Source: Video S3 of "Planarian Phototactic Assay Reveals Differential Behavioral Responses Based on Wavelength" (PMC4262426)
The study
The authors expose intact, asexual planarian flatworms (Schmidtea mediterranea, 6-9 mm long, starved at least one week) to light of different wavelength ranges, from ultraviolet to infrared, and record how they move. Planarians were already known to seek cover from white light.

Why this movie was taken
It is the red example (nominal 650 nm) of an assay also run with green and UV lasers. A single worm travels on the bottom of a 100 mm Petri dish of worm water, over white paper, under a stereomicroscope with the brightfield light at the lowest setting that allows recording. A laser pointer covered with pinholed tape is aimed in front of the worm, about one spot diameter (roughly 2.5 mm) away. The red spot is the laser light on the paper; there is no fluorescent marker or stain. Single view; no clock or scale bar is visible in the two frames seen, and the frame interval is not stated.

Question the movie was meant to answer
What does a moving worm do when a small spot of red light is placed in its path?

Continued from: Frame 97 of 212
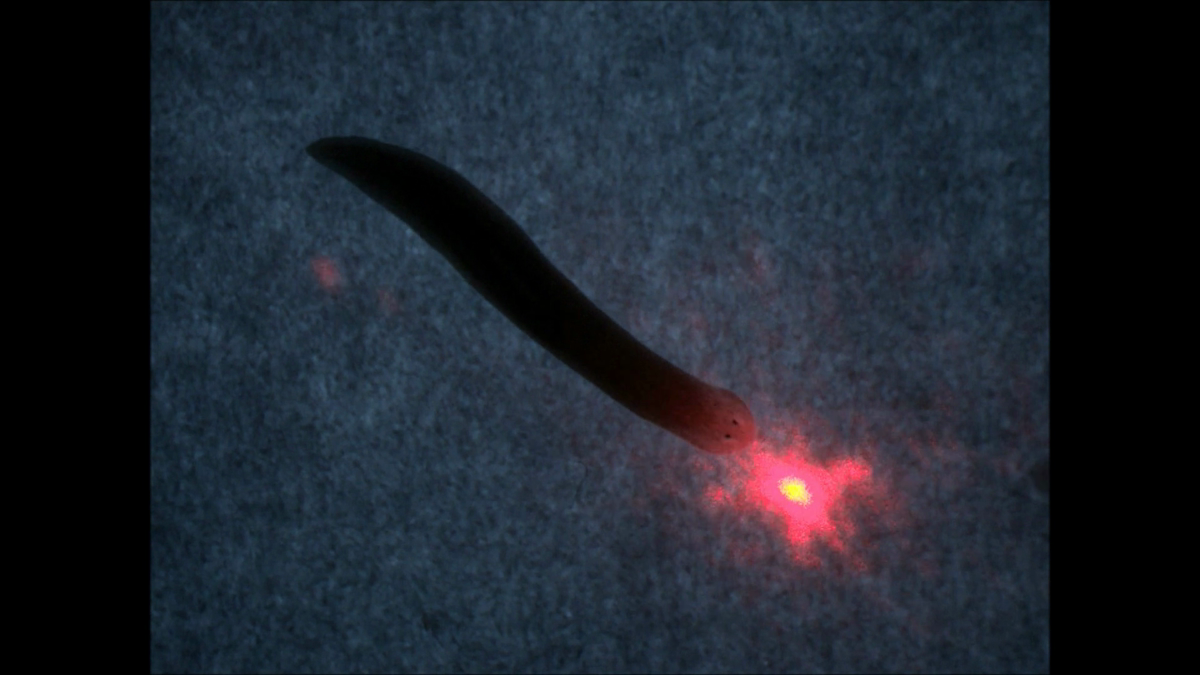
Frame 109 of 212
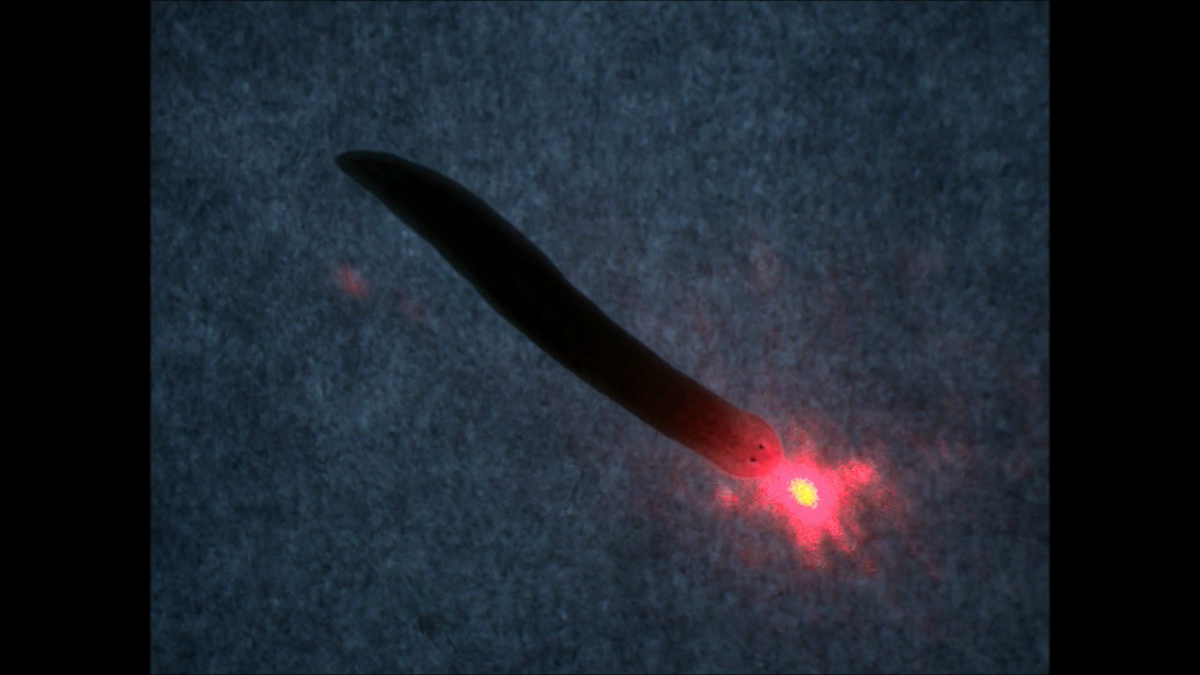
The worm glides further into the red light's glow without turning away or recoiling, its closest approach so far. It closes the gap mainly by its own travel: the head first advances while the spot barely shifts, then head and spot move on together. Head and tail each cover about 6% of a body length overall, and the body keeps its length, as expected if ventral cilia supply the thrust without muscular shortening.

The line between the eyes hardly rotates, so the steering muscles are probably holding their tone. The light remains slightly right of the head's axis, but the more strongly lit head makes no compensating left turn. This again weakens the idea that right-eye input drove the earlier left swing. The right-front head margin now meets the brighter halo, so any photoreceptor drive or local warming there is still too weak to trigger visible escape. The eyes remain short of the core, and continued approach alone does not show attraction.

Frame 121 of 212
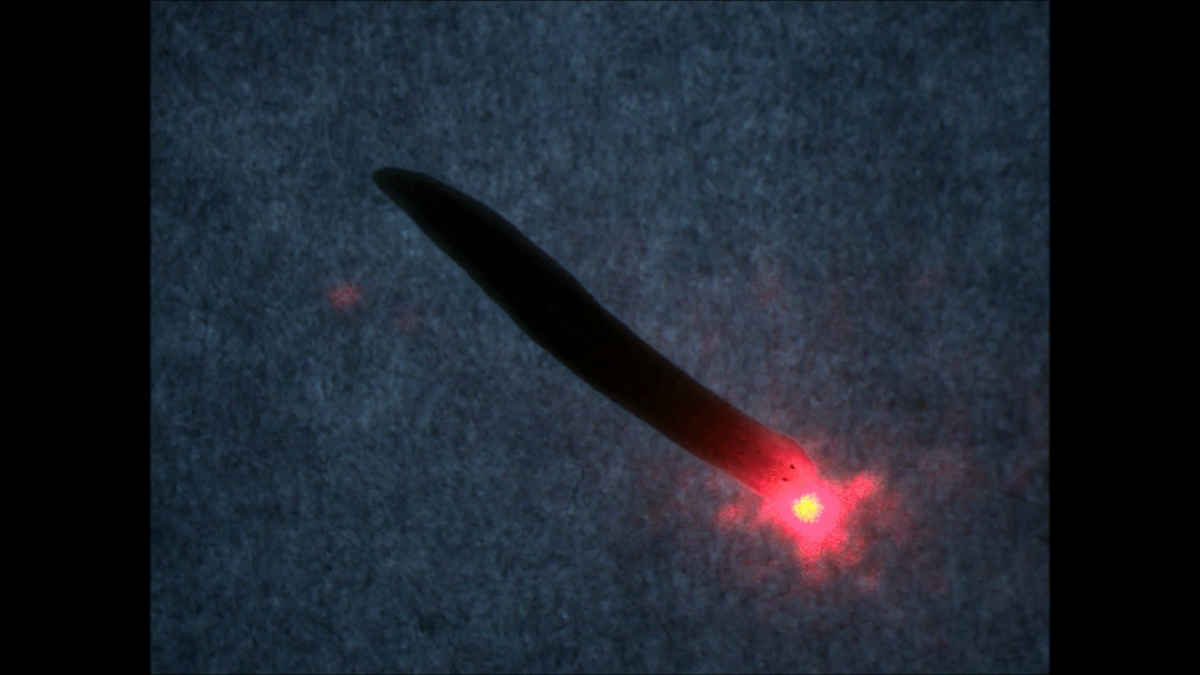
The worm glides on until the right front of its head is in the bright halo of the red light, still without turning away or recoiling. Head and tail each advance by about 7% of a body length and the body keeps its length, so ciliary propulsion continues without muscular shortening. The eyes close roughly a third of their remaining distance to the core, mainly by the worm's own travel.

The experimenter first moves the spot slightly ahead, then shifts it toward the worm's right. The line between the eyes barely rotates, so steering tone probably holds while the light becomes much more one-sided. The right eye, now near the halo, probably receives more light than the left, yet no corrective left turn follows. This addresses the earlier ambiguity of a centred light: a left-right difference is now likely available, but apparently too weak in photoreceptor terms to steer the worm, at least so far. Glare hides the head margin, so contact with the core is uncertain.

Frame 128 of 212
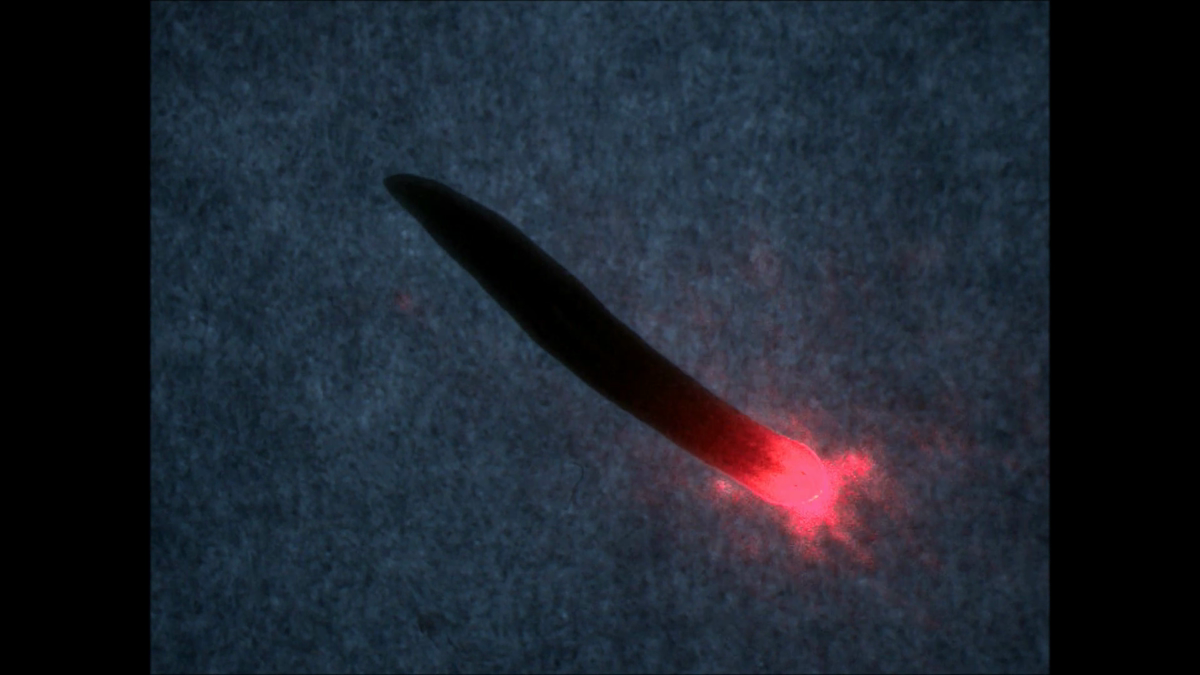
The worm now has the red beam on its head and shows no immediate avoidance: this is the first direct exposure in the movie. Most of the overlap comes from the experimenter, who moves the spot back and toward the worm's left onto the head, while the worm itself glides only about 2-3% of a body length forward. The intense core no longer shows on the paper, and the head tissue glows instead, probably because it scatters the beam internally. Both eyes remain just visible as faint dark specks inside the glow, which places them in the lit region, so their photoreceptors probably receive far more light than before.

The head margin stays smooth and rounded, without turning, and head and tail advance about equally, so there is no muscular shortening. This strengthens the reading that red drives the avoidance circuit weakly, and any heating has not provoked a visible recoil. However, only one new position follows contact, so a delayed response remains possible.

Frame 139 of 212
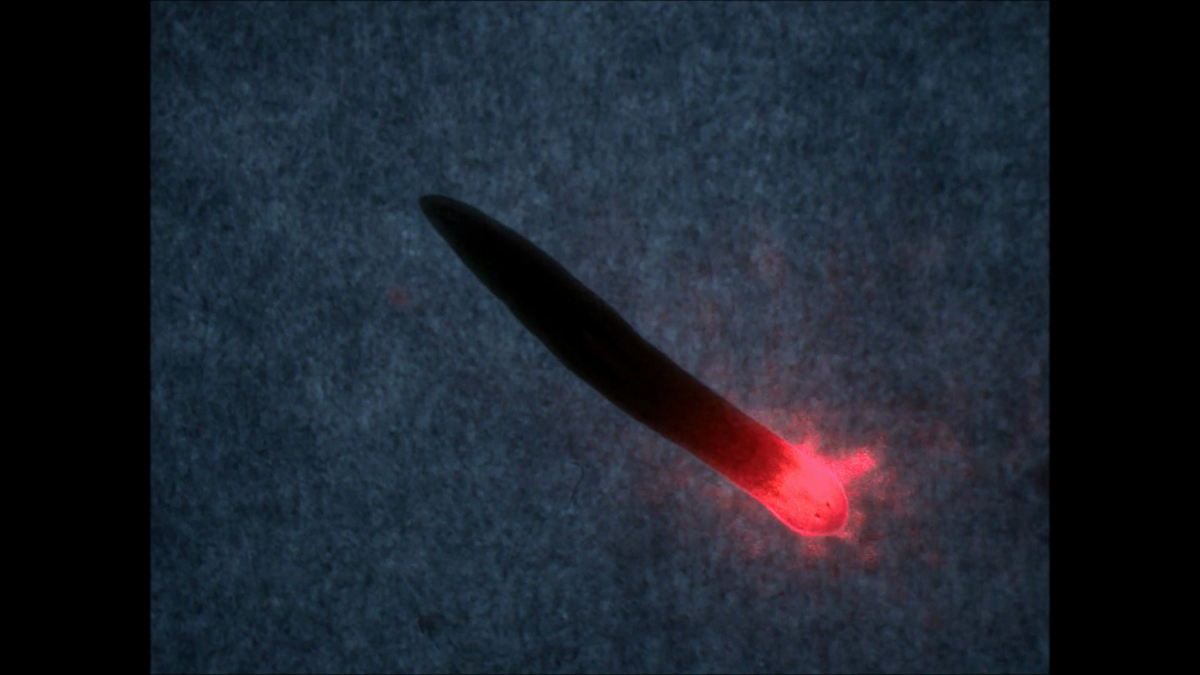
The worm glides on with its head in the red beam, and sustained direct exposure still does not stop or repel it. Head and tail each advance by about 7-8% of a body length over two jumps, with no shortening or humping, so ventral cilia probably keep supplying the thrust. This weakens the possibility of a delayed recoil, although the elapsed time is unknown.

The light becomes weighted toward the worm's left, apparently because the experimenter first shifts the spot that way and then follows the head. The eyes now stand out as dark marks inside the glowing tissue, consistent with pigment cups absorbing red, which confirms that both lie in the lit region.

The head drifts and rotates slightly to its right, easing the leftward neck curve, probably through small changes in longitudinal muscle tone. This could be mild avoidance through the left eye, but it is no larger than earlier exploratory swings. Red therefore still looks like a weak input to the escape circuit, with no sign of a strong response to heat.

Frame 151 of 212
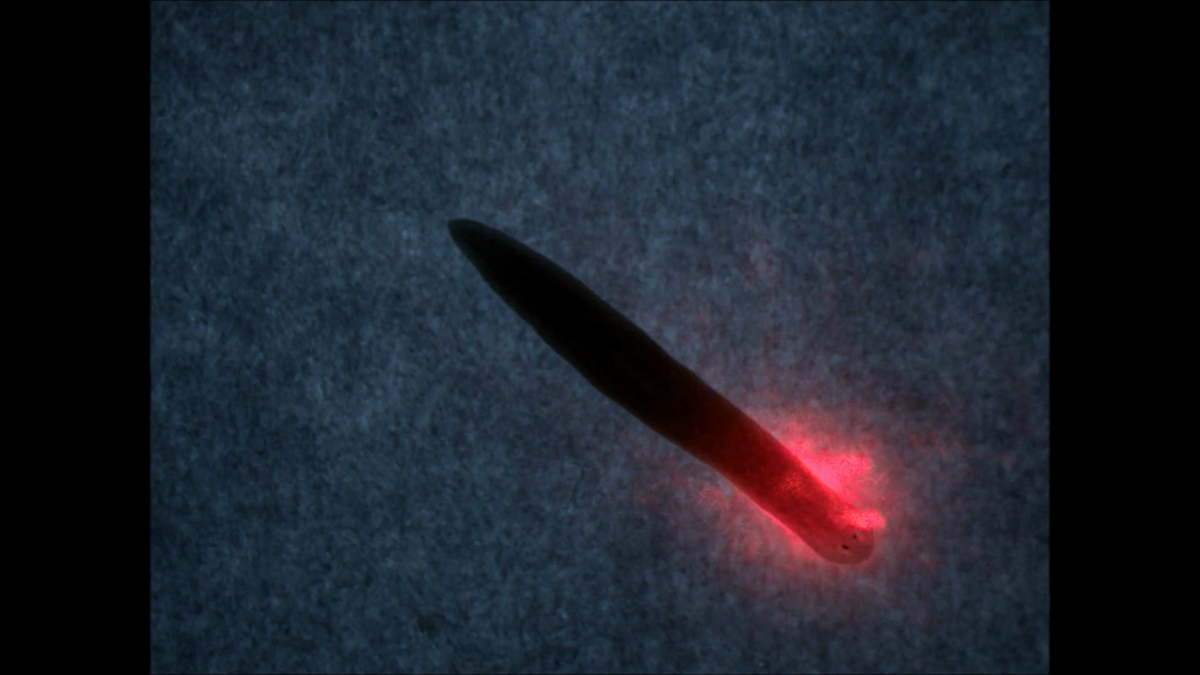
The worm glides its head out of the direct beam, which now falls on the left side of the neck, and neither its gliding nor its body length changes. Head and tail each advance by about 7% of a body length, with no humping, so ciliary thrust probably continues as before. The head's exit is not an escape by the worm alone: the experimenter first moves the spot back and to the worm's left as the head glides on, then brings it forward again alongside the head.

The light is now strongly one-sided. The left eye lies nearest the halo and probably receives more light than the right, yet the line between the eyes barely rotates. The body has straightened a little more, with a slight rightward drift that could be weak avoidance but continues the earlier easing of the left curve, probably through small changes in longitudinal muscle tone.

The core also lights neck tissue behind the eyes, without local contraction, so neither extraocular light sensing nor warming there triggers visible escape.

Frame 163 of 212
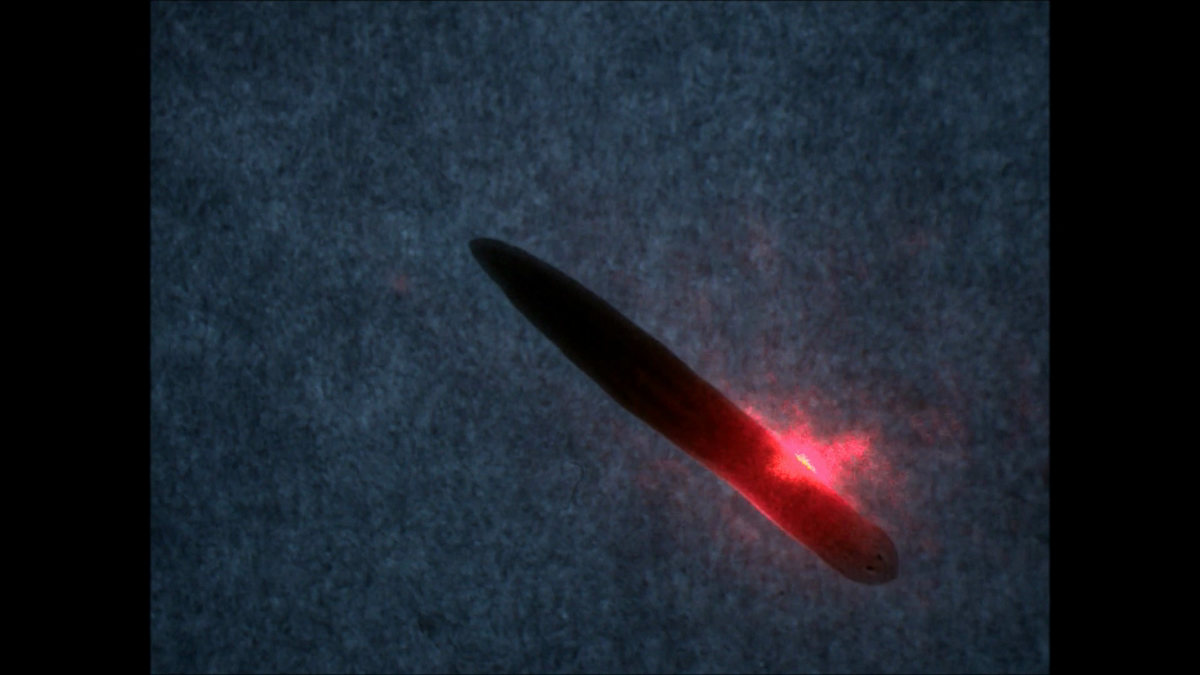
The worm glides on with its head clear of the red beam, showing neither escape nor any speed-up that can be judged. Head and tail both advance, by about 5-7% of a body length over two jumps. The outline stays smooth and extended, so ventral cilia probably still provide the thrust.

The experimenter has first dropped the light back to the left flank behind the head, then moved it forward with the worm. The head now looks much less lit. The beam lies almost directly behind the eyes, where the pigment cups leave a posterior blind field in a related planarian (Dugesia japonica, PMC6155068), so eye input has probably fallen.

This makes the flank a better test of extraocular sensing. In S. mediterranea, light on the tail alone makes it thin for near-ultraviolet but not for red (PMC5536891), and in D. japonica near-ultraviolet on the front third of the body causes turning (PMC11879593). Here the lit neck shows no obvious thinning, contraction or bend away, although glare blurs its left edge, and the line between the eyes barely rotates. The earlier slight rightward drift does not grow, which weakens its reading as left-eye avoidance.

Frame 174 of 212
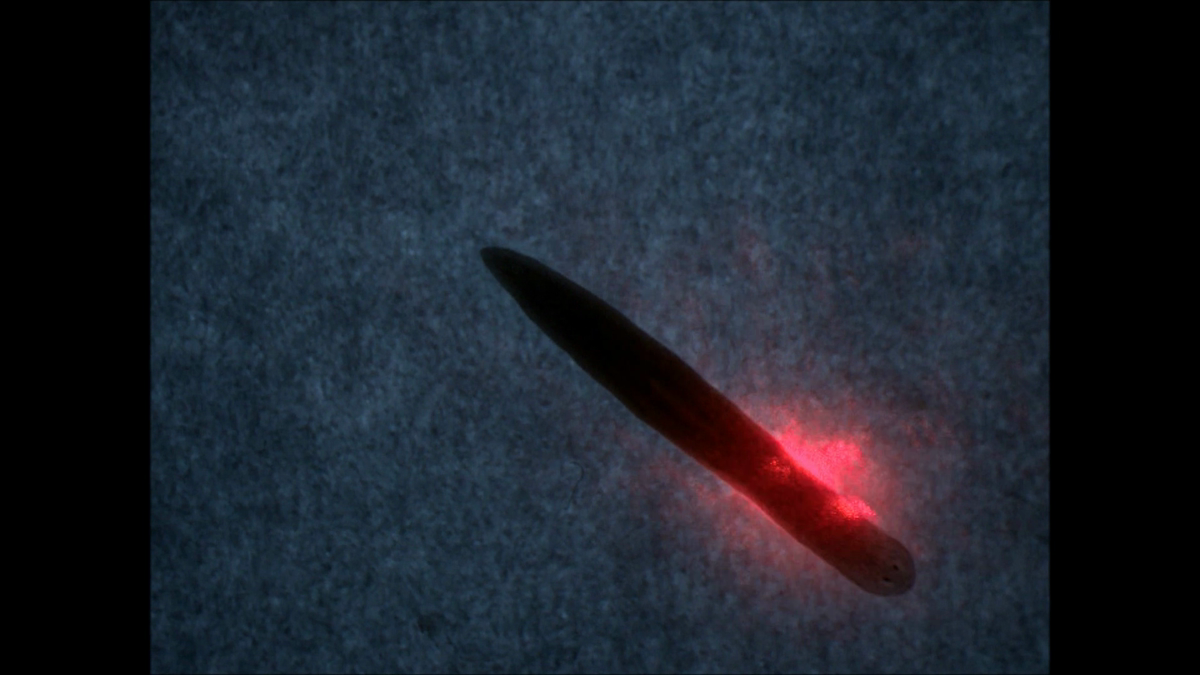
The worm keeps gliding while the red light rests on its left flank and neck, and it still neither turns away nor recoils. In a single jump the head advances by nearly 4% of a body length and the tail by about 2.5%, so the body lengthens by about 1%. There is no humping, which fits continued thrust from the ventral cilia with a slight muscular stretch.

The experimenter has moved the light slightly forward, so it now falls partly on the worm itself: two bright patches sit on its left side, one on the neck and one closer behind the head. The saturated core no longer shows, so the local dose may have changed. The head is only faintly lit and the line between the eyes barely rotates, suggesting that the photoreceptors still receive little of the light.

Because the illuminated body wall does not visibly thin, contract or bend, this adds to the evidence that neither extraocular sensing of red light nor local warming triggers escape here. One new position cannot exclude a small change in speed.

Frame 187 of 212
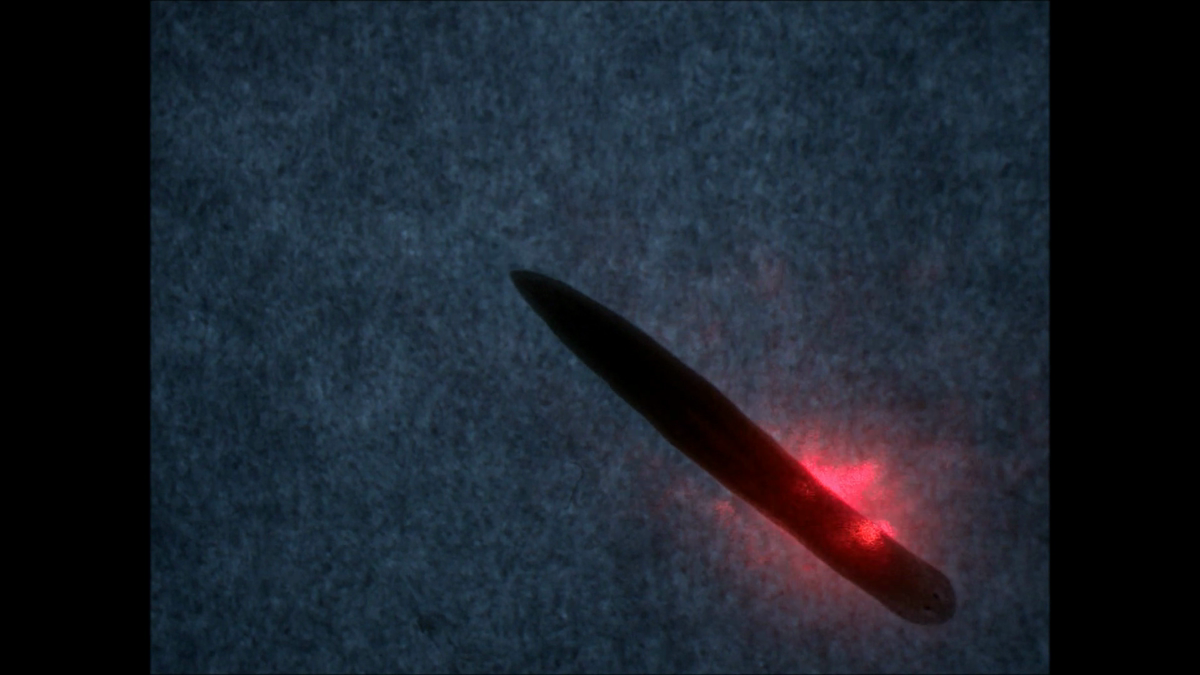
The worm keeps gliding on an almost unchanged heading, although the red light now reaches across its neck. Over three jumps the head advances by about 9% of a body length and the tail by about 7%, with no humping or shortening, so ventral cilia probably still supply the thrust. The difference is a real stretch of about 2%, continuing the one just before. Stretching is the opposite of a recoil, but it is not proof of indifference: in Dugesia japonica, near-ultraviolet on the middle of the body evokes elongation (PMC11879593). The same worm also lengthened earlier with no beam on its flank, so a slow change in muscle tone during gliding is at least as likely.

The experimenter first moves the bright patch off the left edge and onto the neck's back, keeps it there as the worm advances, then lets it slip back to the left edge. This is a more central exposure of the tissue behind the eyes, where planarian ventral nerve cords run. The neck neither thins nor contracts locally, and the line between the eyes barely rotates, which argues against strong red-driven extraocular escape or irritating heat. The head itself is only dimly lit, so this interval says little about the eyes.

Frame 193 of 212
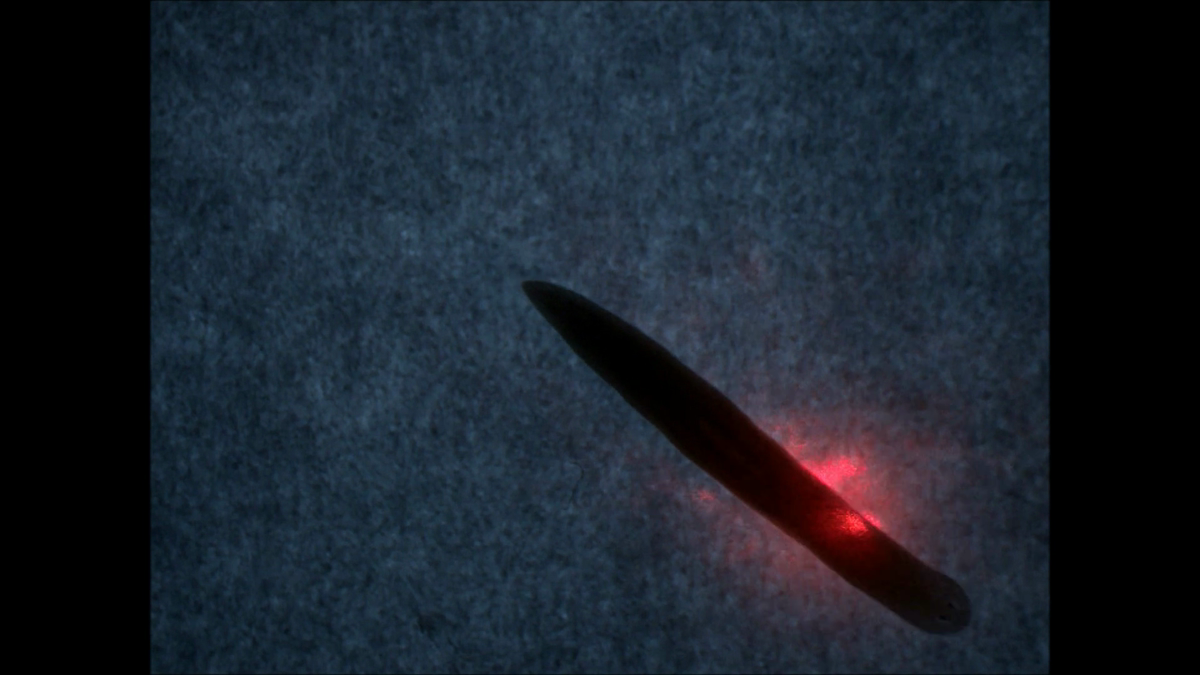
The worm keeps gliding out from under the red light, with no sign that the beam has hurried, halted or turned it. Head and tail each advance by about 3% of a body length in a single jump, and the extended body shows no humping, so the ventral cilia probably still supply the thrust.

The lit patch ends up farther back along the worm, toward the trunk, partly because the worm glides forward and partly because the experimenter lets the spot drop back. New body wall on the left is now exposed, and it neither contracts nor bends away. The head tip shows at most a slight shift to the left, the lit side, which is within earlier exploratory swings and opposite to avoidance.

The head is dimmer, so its eyes probably receive little red light, and this interval tests mainly extraocular sensing and warming. One new position cannot reveal a change in speed.

